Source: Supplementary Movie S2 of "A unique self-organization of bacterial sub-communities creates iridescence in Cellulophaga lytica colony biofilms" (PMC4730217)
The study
The authors examine colony biofilms of Cellulophaga lytica CECT 8139, a gliding marine bacterium isolated from a sea anemone surface and already known to form iridescent colonies. They use optical microscopy, image analysis, spectrophotometry, electron microscopy and optical modelling to look for the physical origin of the colours.

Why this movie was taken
It is one of several descriptive movies of colonies on different media. The strain was streaked on cytophaga agar (CYT) and incubated for 24 h at 25°C. The colony was viewed under epi-illumination with a Keyence digital microscope at x200 while the plate was continuously rotated, so the field itself moves. No fluorescent marker or stain is mentioned; colours are those seen in reflected light. Single panel, with black bands above and below the image; 336 frames. Frame interval, rotation speed and scale bar are not given. Single cells are not expected to be resolved.

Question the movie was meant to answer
What does the surface of a CYT-grown colony look like at this magnification, and what, if anything, happens to its colours and brightness as the plate is rotated?

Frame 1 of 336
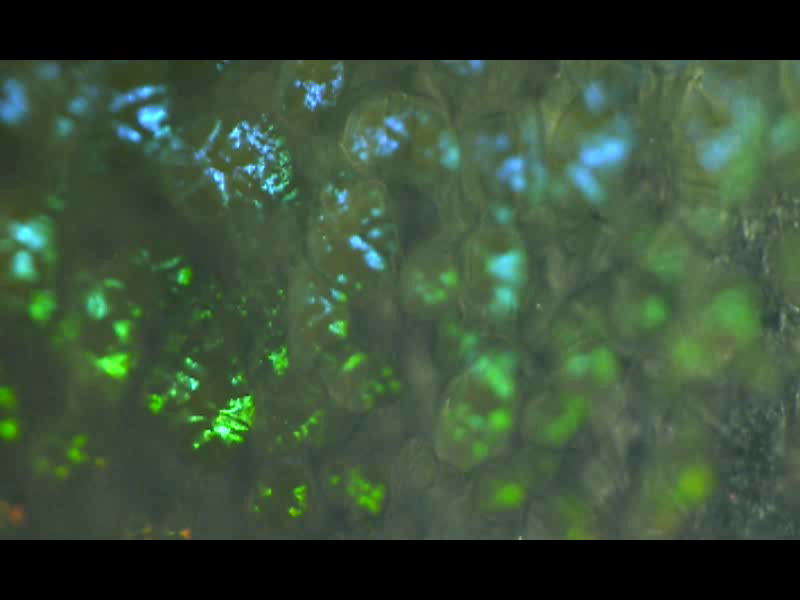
The system is a 24-hour colony biofilm of Cellulophaga lytica, a rod-shaped marine bacterium that glides over surfaces without flagella. As the rods multiply and glide, they pile into a thick film. In other iridescent bacteria, rods packed side by side at regular spacing act as a photonic crystal, each domain returning a wavelength set by its spacing, tilt and the light's angle. Pigment would instead absorb in much the same way from every direction, so rotating the plate tests whether the colour depends on orientation.

At this moment the colony is not uniformly reflective. Vivid patches, some split into fine parallel streaks, sit inside or beside rounded, faintly outlined compartments, separated by dull material. These compartments probably are multicellular relief in the biofilm, each holding vast numbers of unresolved cells. Only some parts therefore seem to be ordered and tilted suitably to send light to the lens; the dull areas may be disordered or merely misaligned.

Patch hue shifts progressively across the field, from short wavelengths through middle ones to a few long-wavelength specks at the opposite side. That grading spans many compartments, suggesting a changing light angle or colony slope more than separate cell types, although graded cell spacing could also produce it. One frame cannot separate these.

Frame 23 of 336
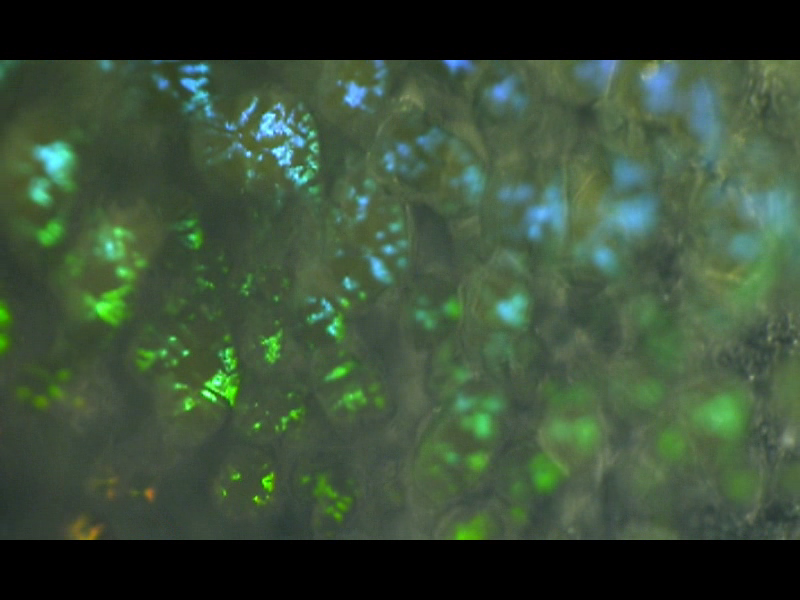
The biofilm keeps its relief while the plate carries it clockwise through roughly ten degrees: the rounded compartments move together, with no sign of cells migrating between them. What changes is which parts of a compartment reflect. In the compartment with radiating streaks, reflection fills in on one side, and the finely striped patch below it breaks into a narrower, more irregular shape. Probably each compartment holds many small ordered packs of rods at slightly different tilts, and turning brings some into the reflecting condition and others out. Slow rearrangement by gliding is a less likely explanation, because the outlines hold.

Most patches that can be followed keep nearly the same hue, and the boundary between short- and middle-wavelength zones tilts with the colony. Over this small turn, that weakens my earlier lean toward a fixed light-angle gradient: local slope or cell spacing, which travel with the film, also seem to matter. A larger rotation should separate these.

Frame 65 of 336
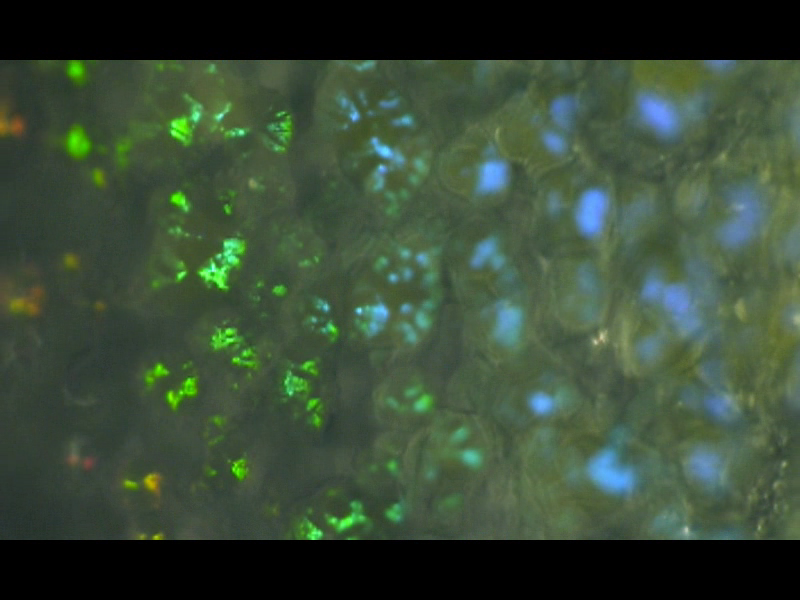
The colony carries its hue pattern with it. The biofilm has turned about 45 degrees clockwise since the last note, and the middle-to-short-wavelength boundary has swung with it by about as much. Most compartments that can be followed keep their hue class, although a few bluish-green patches drift toward green. A gradient fixed in the illumination therefore cannot be the main cause, so my first lean looks wrong. Rod spacing that varies across the film is a reasonable guess; local slope remains possible, especially if the light comes fairly evenly from all sides.

Reflectance depends more on orientation. The radiating-streak compartment gradually thins from dense streaks to scattered dashes, while a small patch beside it opens into a crisp fan. Their relative positions hold, so ordered domains entering and leaving the reflecting condition, as their rods change direction and tilt relative to the light, fit better than cell migration. Pigment alone would not readily give such selective changes. The fan probably reflects rod packs splayed around a curved surface, but the cells remain unresolved.

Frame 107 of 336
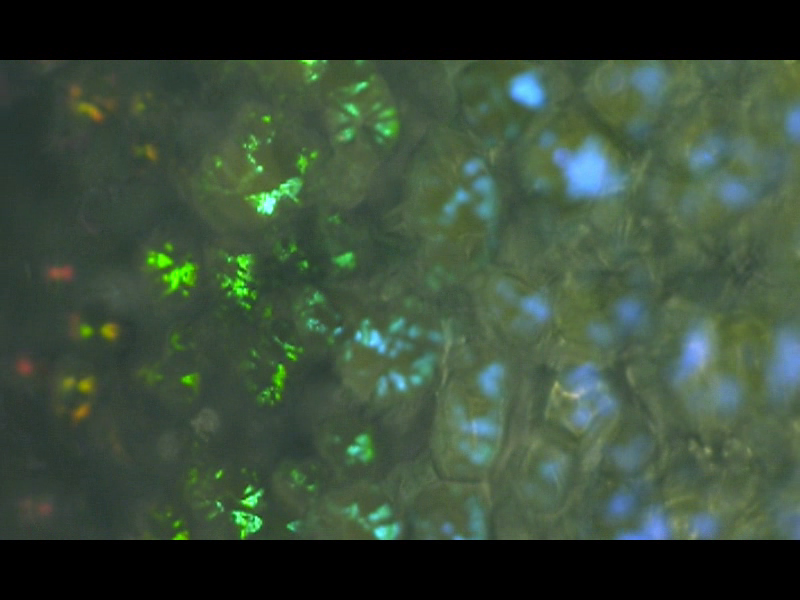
The biofilm turns another 35–40° clockwise or so, and its ordered domains keep switching on and off as they reorient. The small fan noted earlier opens into a rosette of wedges spread around its compartment, while a compact short-wavelength patch in a neighbouring region breaks into a diffuse area with an off-centre spot. Neighbours keep their arrangement, so rod packs arranged radially around domed or curved compartments are my best guess; cell migration remains less likely.

The hue order again goes round mostly with the colony: near the turning point its axis swings by about 30°, close to the turn of the film. Local hues are less strict. The fan shifts from green to bluish green and one blue patch toward cyan, while other domains, including several green ones, keep their hue class. A gradient fixed in the lighting would have left the order still, so spacing or slope built into the film remains the better guess for the broad order, with each pack's orientation probably adding the smaller shifts. Such shifts still favour structural colour over pigment alone.

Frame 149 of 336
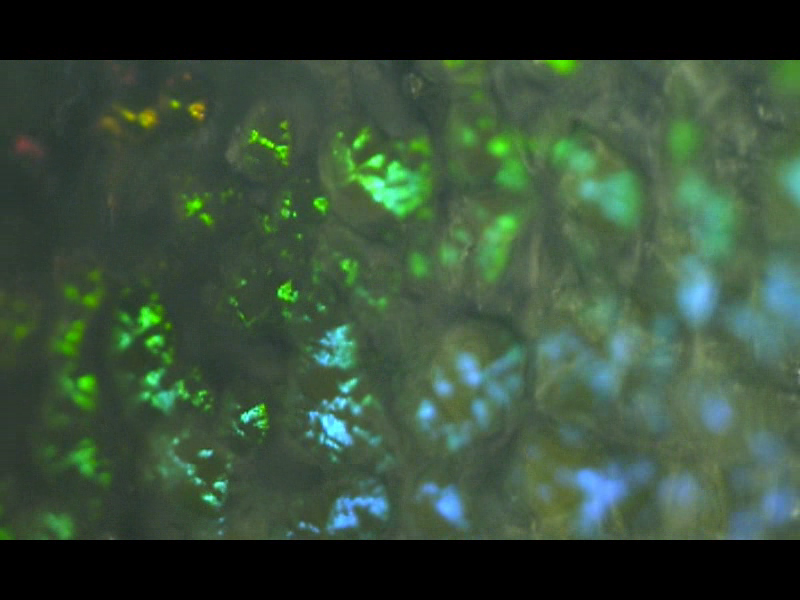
The ordered domains of the biofilm keep exchanging roles as the colony turns about another 55–60° clockwise. The rosette progressively closes into one solid elongated patch. The radiating-streak compartment of the first notes, now softer in focus, goes from a one-sided arc of reflecting spots to a ring around a dull centre, and the neighbouring compartment with the green wedge refills densely on one flank. Neighbours hold their arrangement, so reorientation still explains this better than gliding. A symmetric dome should look much the same after turning. The green-wedge compartment partly behaves that way, since its densest reflection keeps facing the same direction while the compartment turns beneath it, as rods laid in a fan or circle would do. The ring and the rosette change outright, so rod direction or tilt probably also varies within compartments.

The blue-to-orange order turns by about as much as the film, and green domains arrive where blue ones lay. The ring compartment shifts from cyan to blue, but the former rosette stays green, even purer green, on the side where blue domains had been. The broad order therefore belongs to the colony; local rod spacing, slope or tilt could each produce it, and they cannot be separated here.

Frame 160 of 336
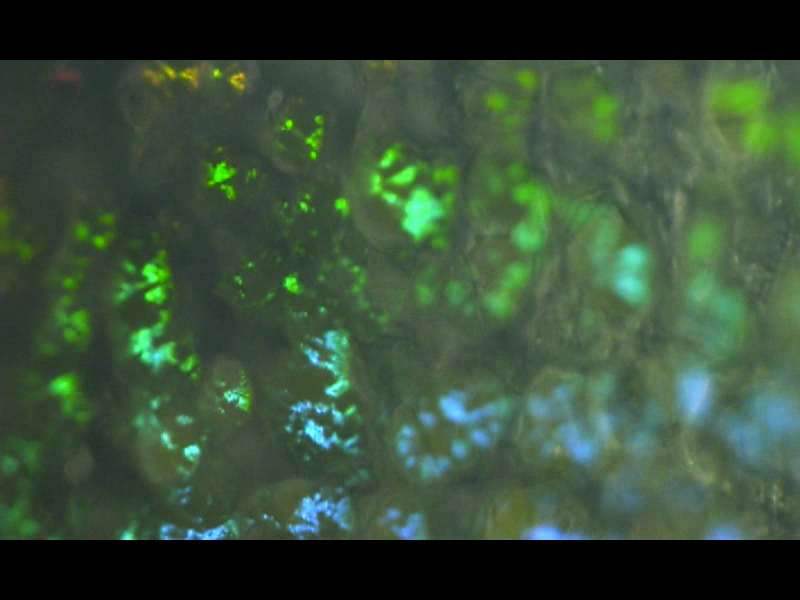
The biofilm's ordered domains respond even to this small turn, roughly 12° clockwise, while the compartments hold their arrangement. In the green-wedge compartment, the dense wedge-like reflection contracts into a compact patch on one flank with separate spots beside it. Two short-wavelength patches near the middle of the colony break into finer, partly stripe-like fragments. Toward the blurred side, an isolated blue spot fades gradually while a nearby cyan domain brightens into two lobes. Such opposite responses fit neighbouring rod packs with different tilts or directions passing through narrow reflecting conditions, rather than overall dimming or a simultaneous movement of cells.

The blue ring gains an elongated bright segment while its smaller spots sharpen; better focus probably contributes, so its outline is weak evidence for cell arrangement.

Most followed domains keep their hue class, and the green-to-blue boundary swings with the film by about the same 12–13°. That supports a contribution built into the film, from rod spacing, slope or tilt, rather than a gradient fixed in the light.

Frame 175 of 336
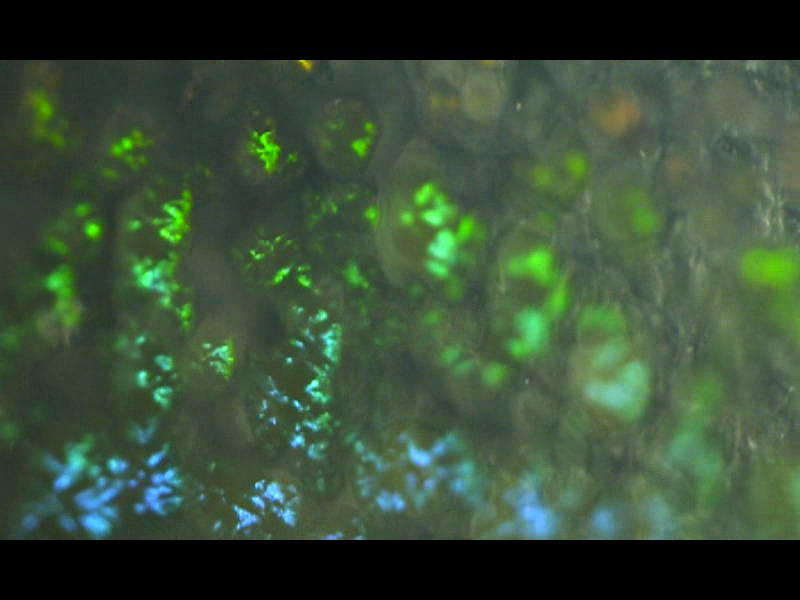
The biofilm turns about 20° clockwise, and its ordered domains again respond separately while the compartments keep their neighbours. The cyan two-lobed domain noted at frame 160 loses brightness steadily and spreads into a paler, greener wedge, as a distinct green segment emerges in the same compartment. The blue ring breaks into scattered streaks, and two short-wavelength patches beside it fragment into many small spots along one flank. These gradual changes fit rod packs passing through the reflecting condition better than gliding, although changing focus may affect the ring's shape.

The cyan domain turns greener while moving toward the short-wavelength side, opposite to what a fixed light-angle gradient alone predicts. Several neighbouring compartments also run from green at one end to bluish green at the other, and this sequence restarts in the next compartment. Rod packs tilted differently around each compartment's curved surface probably contribute, though local spacing could do the same.

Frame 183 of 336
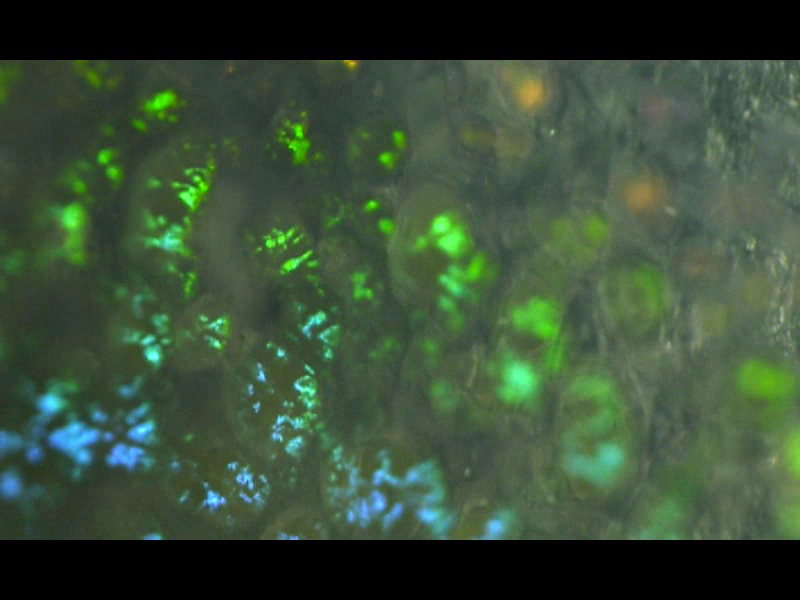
The biofilm's reflecting domains keep shifting independently as it turns another 11° or so clockwise, and no compartment visibly changes neighbours. In one compartment, a cyan domain dims and greens while the green domain beside it strengthens; in the next, a bluish-green domain contracts into a brighter, greener spot. The pale wedge noted at frame 175 separates into a thin green arc and a bluish-green band. Rod packs with different tilts or directions within each compartment still explain this best.

The informative contrast is in hue. On the opposite side of the colony, a teal domain beside the large blue patch gradually becomes brighter and sky-blue while being carried away from the short-wavelength side. Orange domains also move inward without turning green. A fixed light-angle gradient alone would predict the reverse for the teal domain, so orientation or spacing built into the film probably matters more here. Pigment alone would not explain such opposite shifts, but tilt and spacing remain inseparable.

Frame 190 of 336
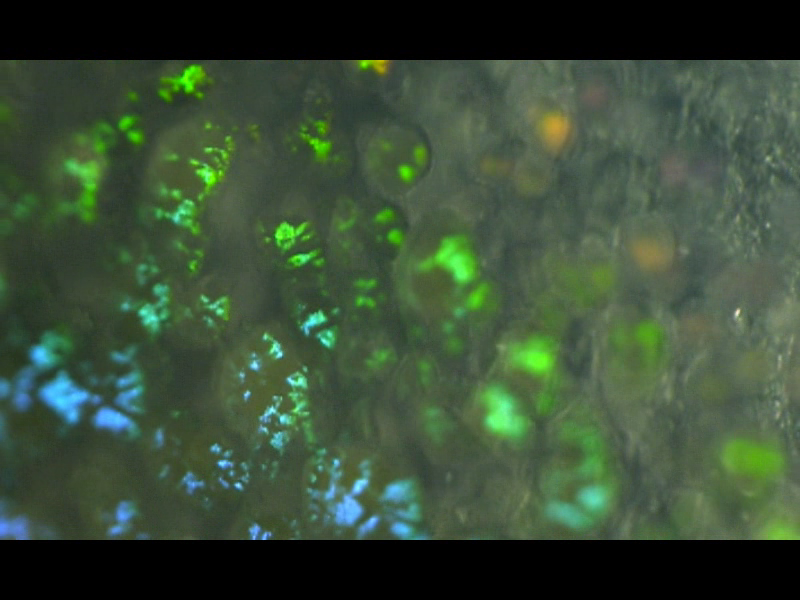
The colony's ordered domains keep trading brightness as the biofilm turns about 8° clockwise, while the compartments hold their places relative to one another. Within one green compartment, separate spots and a bluish-green tail give way to a one-sided arc as the tail fades; nearby, a loose row of streaks gathers into a brighter, compact patch. Long-wavelength domains respond separately too: one orange spot strengthens while its neighbour weakens. Rod packs with individual tilts or directions still explain this better than gliding. The rounded outlines look crisper, probably from focus rather than growth.

Single domains shift in hue without a common direction. A cyan cluster dims and turns teal and a mint-coloured domain becomes greener, yet the large blue patch stays blue. Meanwhile the whole blue-to-orange order turns with the film by about the same angle, so these small shifts probably come from how each pack meets the light rather than from its place in a fixed gradient. This small turn cannot separate tilt from spacing.

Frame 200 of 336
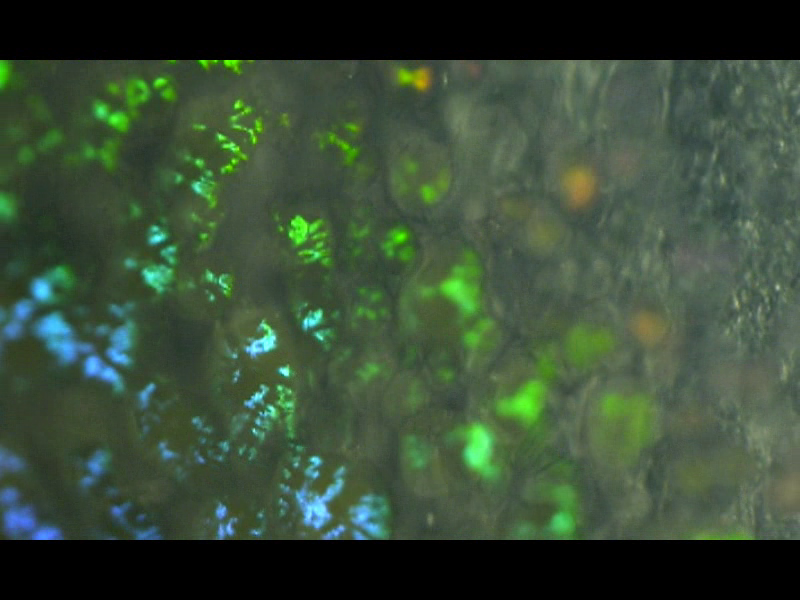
The colony's reflecting domains keep responding one by one as the biofilm turns about another 11° clockwise. In the streaked compartment among the blue domains, a few scattered points grow steadily into a bright cyan cluster along its upper flank, while the separate packs on its lower flank keep reflecting. On the green side, one compartment's broad arc dims and becomes patchy, whereas a faint neighbour brightens into a compact spot. The compartments keep their neighbours throughout, so rod packs with individual tilts or directions crossing the reflecting condition still explain this better than gliding.

Hue shifts within single domains are mixed: a dim teal patch brightens to cyan, a bluish-green domain loses its blue component, and a mint patch breaks into greener spots. The colony-wide hue order, in contrast, turns by about as much as the film. The order therefore seems built into the colony, with each pack's orientation to the light adding local shifts, though spacing could differ too; fixed pigment alone would not readily give such mixed shifts.

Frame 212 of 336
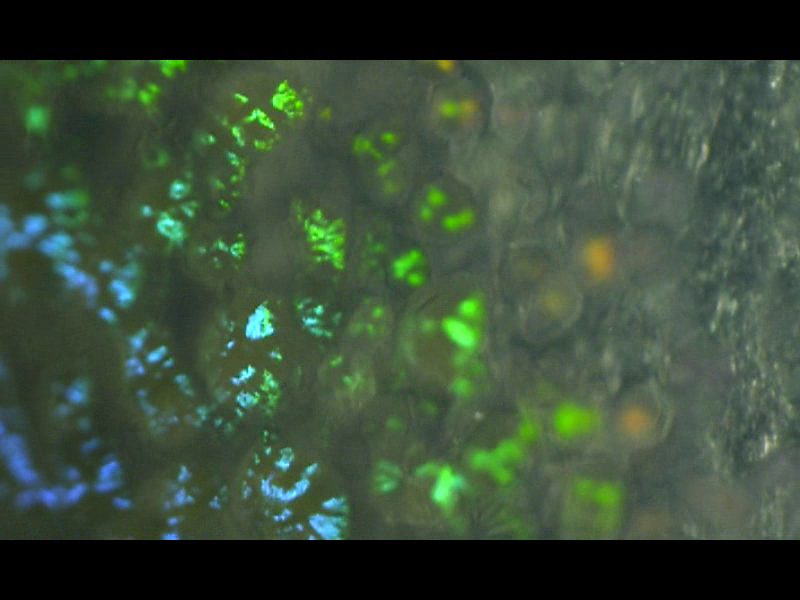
The colony's ordered domains keep answering to orientation as the biofilm turns another 14° or so clockwise, and the clearest cases now lie near the turning point, where they hardly travel. The cyan cluster noted at frame 200 draws together into a compact, bright patch, while its close neighbour dims and breaks into duller, greener dashes. The nearby green fan loses its solid upper part and becomes a set of short parallel streaks. Position in a fixed light gradient barely changes for these domains, so turning the rod packs relative to the light is the better explanation for their altered brightness and hue.

Farther out, a hazy green domain strengthens steadily while the next one fragments, again without compartments changing neighbours. The gradual, opposite responses still argue against gliding. Orange domains stay orange as they are carried round, so a local contribution from spacing or tilt remains likely; the unresolved cells cannot tell us which.

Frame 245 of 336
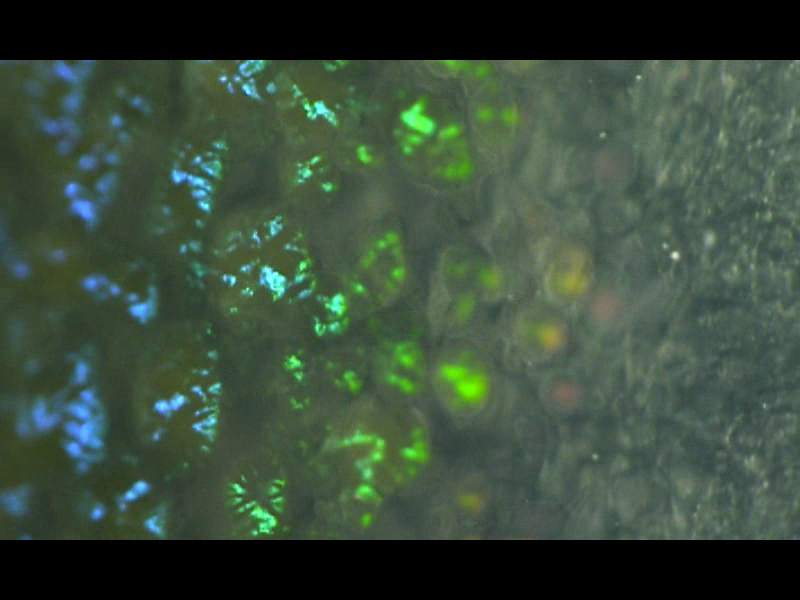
The biofilm turns about 50° clockwise, and the colony's hue order turns with it by roughly 45°. Blue, cyan, green and yellow-orange domains keep the same order within the film while the whole sequence goes round. A gradient of light angle fixed across the field would have held that sequence still, so the order seems to belong to the colony, through cell spacing, cell width or the slope of the film. Orientation can still change hue locally: one outer compartment reflecting green and orange becomes yellow-orange.

Within compartments, ordered packs keep trading roles. A filled green patch opens into a ring of spots, a hazy one resolves into radial spokes (helped by focus), one green compartment gains a pale mint streak, and two separate spots merge into a strong reflection as their neighbour fades. The compartments keep their neighbours, so unresolved rod packs with different tilts or directions remain the best explanation, rather than gliding.

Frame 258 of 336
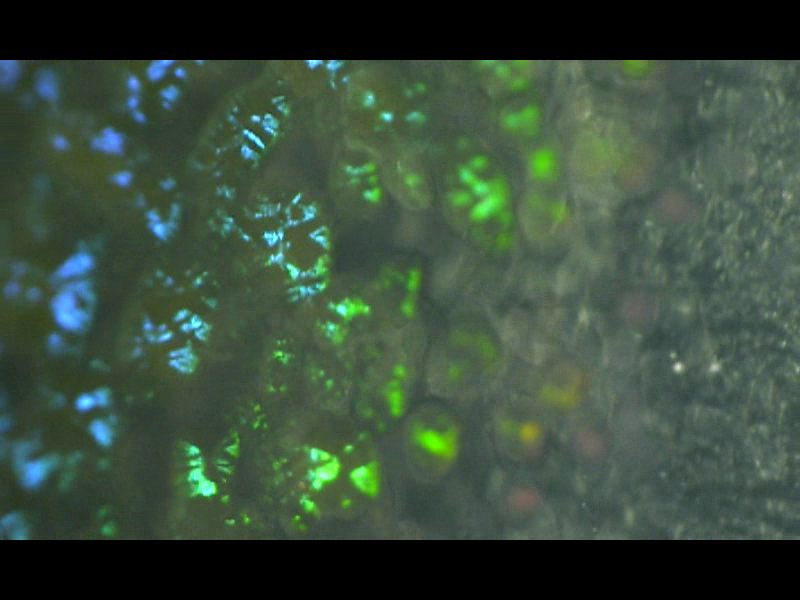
The biofilm turns about 20° clockwise and the blue-to-orange order turns by nearly as much, about 18°, so the sequence still travels with the colony. A small cyan-teal compartment becomes mainly green without changing its neighbours, which suggests that its own packs meet the light differently. Orange and red domains keep their hue. The grainy, almost colourless zone remains in view beyond the orange domains, and bright specks on it turn with the film. It is therefore part of the plate's own surface rather than a stationary region of unfavourable light; the film there is probably thin or poorly ordered.

Inside compartments, the ordered domains regroup gradually. The large blue cluster of grains becomes a ring around a dull core, partly through changing focus; a neighbouring bright green patch narrows to an oblique bar; a green arc gives way to two compact wedges. Compartments keep their neighbours, so rod packs with different tilts or directions, not gliding, probably explain this.

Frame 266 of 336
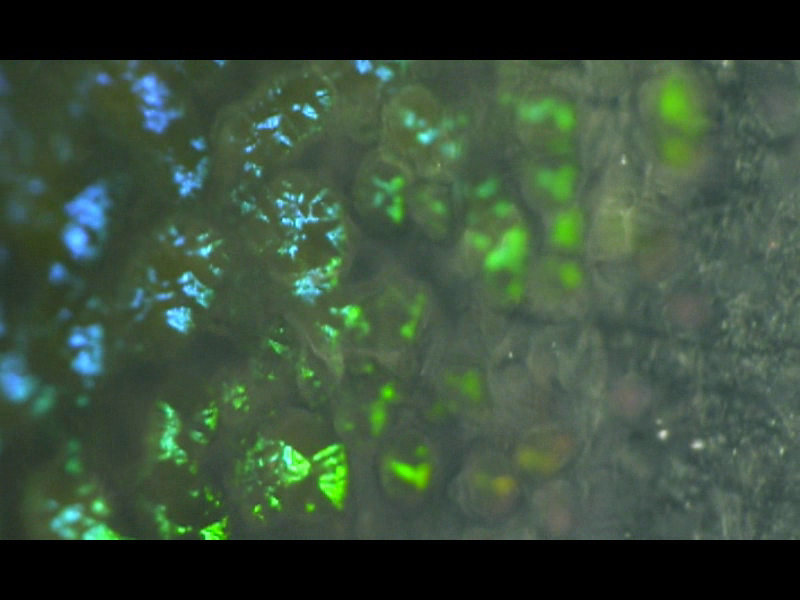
The colony's ordered domains keep regrouping separately as the biofilm turns about 12° clockwise. Near the turning point, where travel across the field is small, the cyan ring's dull core fills gradually with branching streaks. In a green compartment, one of two wedges lengthens into a striped fan, while the neighbouring compartment's broad bar thins to a bent line. Among the blue domains, two separate spots join into one patch. The compartments keep their neighbours, so rod packs with individual tilts or directions remain a better guess than gliding; improving focus may sharpen the streaks.

Hue travels with the film: blue, green and faint pink domains keep their hue class, and the slanting green-to-orange boundary turns with them. This continues the pattern of frames 245 and 258, although local tilt and spacing cannot be separated. One hazy yellow-green domain fades beside the grainy, nearly colourless zone, perhaps as its packs leave their reflecting condition.

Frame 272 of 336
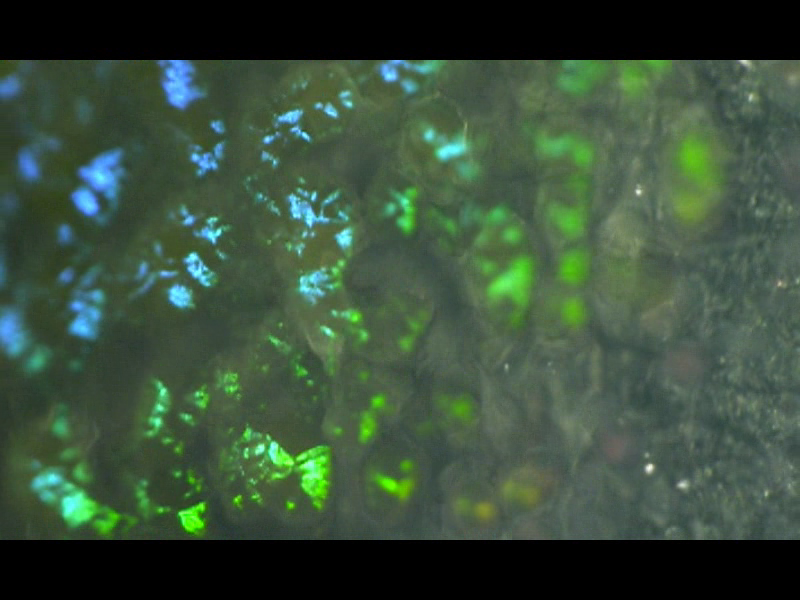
The colony's ordered domains keep responding separately through a turn of only about 6–7° clockwise, and the compartments keep their neighbours. Near the turning point, the branching streaks noted at frame 266 draw together into a denser blue patch, while a nearby green compartment loses most of its one-sided arc. In another compartment, scattered teal spots strengthen steadily into a bright cyan bar, and at the colony's short-wavelength side a faint blue domain brightens as well. Such opposite, gradual responses still fit unresolved rod packs with different tilts or directions better than gliding or overall dimming, although focus may alter the streaks' outline.

Blue, green, yellow-orange and faint pink domains mostly keep their hue class. The cyan bar gains in blue as it strengthens while its neighbours do not, so tilt or spacing within that compartment probably contributes. The hazy yellow-green domain continues to fade beside the grainy, nearly colourless zone, consistent with it leaving its reflecting condition.

